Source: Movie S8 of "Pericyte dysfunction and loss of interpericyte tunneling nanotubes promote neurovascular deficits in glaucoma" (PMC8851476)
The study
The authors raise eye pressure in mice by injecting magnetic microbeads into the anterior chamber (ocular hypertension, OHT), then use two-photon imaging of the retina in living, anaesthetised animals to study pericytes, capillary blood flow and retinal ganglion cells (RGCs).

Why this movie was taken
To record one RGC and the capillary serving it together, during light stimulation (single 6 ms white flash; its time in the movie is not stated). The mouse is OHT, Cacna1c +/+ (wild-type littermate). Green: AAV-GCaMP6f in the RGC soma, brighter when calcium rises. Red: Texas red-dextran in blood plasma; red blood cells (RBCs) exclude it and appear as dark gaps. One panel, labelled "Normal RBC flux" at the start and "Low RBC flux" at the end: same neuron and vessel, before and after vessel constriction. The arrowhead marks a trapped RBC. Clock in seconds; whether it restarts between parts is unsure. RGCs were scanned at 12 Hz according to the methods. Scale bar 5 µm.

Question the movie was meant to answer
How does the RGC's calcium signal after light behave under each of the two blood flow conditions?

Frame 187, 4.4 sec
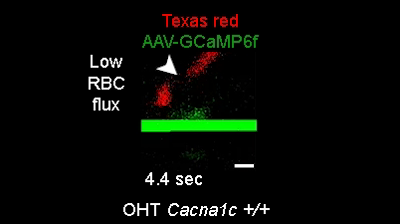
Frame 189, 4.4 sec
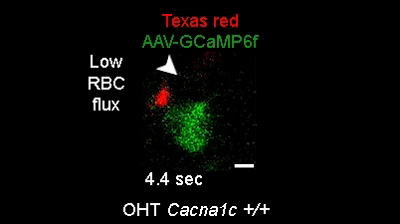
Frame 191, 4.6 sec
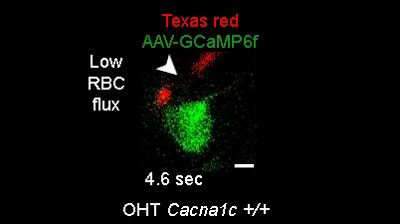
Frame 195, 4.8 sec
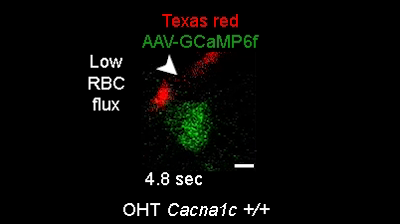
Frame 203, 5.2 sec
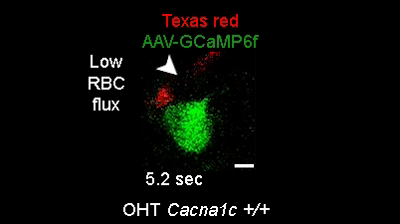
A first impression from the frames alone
With a blocked capillary, one flash evokes a split calcium response: small early peak, dip, then a large, slow wave lasting seconds. Seen: under normal flux the flash gives one transient that peaks within about one scan and is over in about 1 s. With the capillary blocked, GCaMP6f rises modestly by 4.6 s, falls by 4.8 s, climbs from about 5.0 s to saturate the core by 5.4 s, and returns to its pre-flash level only near 10.0 s. Established: GCaMP6f decay is far faster than this. Inference: a generally weaker or slower response would not produce a dip followed by a larger second wave. The early part may be weakened synaptic drive, and the late part a separate process: rebound after amacrine inhibition, NMDA-receptor drive from slowly cleared glutamate, extracellular potassium build-up, or release from stores. Spontaneous bursting by chance is also possible.

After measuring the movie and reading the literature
Blocked capillary: flash response splits in two
In one flash recorded from one retinal nerve cell while its capillary was blocked, calcium rose briefly, dipped, and then rose in a larger wave of about five seconds; the paper's own trace for this cell already shows an early peak, notch and later wave, and neither the flash nor the blockage has been proved to cause the late part.

The decisive tests are missing: repeat flashes, no-flash sweeps during the block, and recovery after it. The finding rests on one blocked flash and one normal flash in one cell.

A retinal ganglion cell normally answers a brief flash with one quick burst of calcium. Here it does so while its capillary flows, returning near rest in about 0.9 s. With the capillary blocked, calcium rises modestly at 0.2 s, drops most of the way back by 0.4 s, climbs to a broad maximum at 1.4 s, sags, crests again at 4-5 s and ends at about 5.6 s. The notch lies 6-10 noise SD below the early peak and 9-15 SD below what follows, in four regions, including unclipped soma edge. The dendrite follows the soma; the red plasma plug and background do not. The flash blanks rows in its own scan, too early to explain the dip.

The biological point is about decay. The early component loses about 80% of its height in 0.2 s, so calcium clearance and the indicator were fast then. A single slow recovery cannot give a dip and a larger re-rise. For this sweep, 'delayed decay' is better read as a second, later bout of calcium entry. Against a tidy version, calcium stays above rest in the notch, and the final fall is about twice as slow as normal (0.42-0.59 against 0.22-0.31 s), so some slowed clearance remains possible.

Whether the flash triggers the late wave is inferred. Only about 7 s of blocked recording are flash-free; none holds such an event, but a spontaneous burst remains possible. The flash bar is thicker in the blocked part and display gain changed, so the two trials are not perfectly matched. No other movie shows a ganglion cell under flash. Mechanisms proposed by the first reader are untested.

The source paper already plots the pattern. Figure 4I shows an early peak, notch, second peak and late maximum for the same neuron and vessel; the passages read mention only smaller amplitude and slower decay. Another OHT example shows one slow peak, so the split is not universal. Movie and figure disagree: the movie peaks at 1.4 s and ends by 5.7 s, the figure near 5.2 s and 9.5 s, and detrending does not reconcile them. If they are separate sweeps, the split repeated; this cannot be decided.

Nearest other work shows weakened synaptic gain in these cells under ocular hypertension and reduced evoked calcium in ischaemic cortex. The observation is confirmed, but it is already drawn in the source, and its cause is open.

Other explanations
1. Slow clearance or slow sensor alone: about 5%. The dip and re-rise argue against it; the twofold slower final fall is a point for a partial role.
2. Spontaneous burst or network event coinciding with the flash: about 25%. For: one trial; only about 4.4 s before the flash and 2.5 s after the wave are flash-free, with 0 such events, which sets a weak limit. A small pre-flash excursion to 99 exists. Against: the timing and Fig. 4I.
3. Unequal stimulus or state: the bar is about 6.5 rows thick in normal and 11 in low, so flash, scan speed or detector recovery may differ. Bright flashes can give late ganglion-cell activity (general knowledge, not tested). About 20% as a contributor.
4. Axial movement: about 5%. Red plug and soma centroid are stable, but there is no structural channel in the soma.
5. Detector blackout: explains dark rows just below the bar in frame 187, not a dip several scans later with normal red and background. Under 3%.
6. Display scaling: noise slopes differ between parts (green 26 vs 17, red 19 vs 27), so resting brightness cannot be compared. It cannot create the time course.

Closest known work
Nearest, opened: PMC8851476 (source). Same cell and condition; plots early peak, notch and late wave, read as lower amplitude and delayed decay. Left as new: only the reading that the late part is a separate event, and the movie-figure mismatch.
PMC7393603 (opened at passages): alpha-ON RGCs in mouse ocular hypertension gain calcium-permeable AMPA receptors and lose synaptic gain at weak stimuli. Same cell class and disease model; no blood flow, and no late wave in the passages read.
PMC6712371 (opened at passages): sensory-evoked neuronal calcium strongly reduced in ischaemic cortex; no split wave in the passages read.
PMC13250102 (opened at passages): in vivo RGC GCaMP6f with nanotubes and ischaemia-reperfusion; no late wave in the passages read.
PMC10518213 (abstract only): transient and sustained light responses of primate ON ganglion cells are pharmacologically separable; no ischaemia.
PMC8380326 (abstract only): RGC hyperexcitability in experimental glaucoma.

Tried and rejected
Detector blackout as the cause of the dip; clipping as the cause of the shape; lateral drift or focus; linear baseline detrending to turn the movie trace into Fig. 4I (does not reverse the crests); a uniform time stretch (by eye, early and late features do not both fit); repeats in S1 and S5 (no RGC). Comparing resting calcium between parts was dropped because display gain differs. An earlier draft said about 7 s were flash-free after the wave; it is about 2.5 s. Ten searches found no report of a split RGC flash response during a stall; this is limited, not proof of absence.

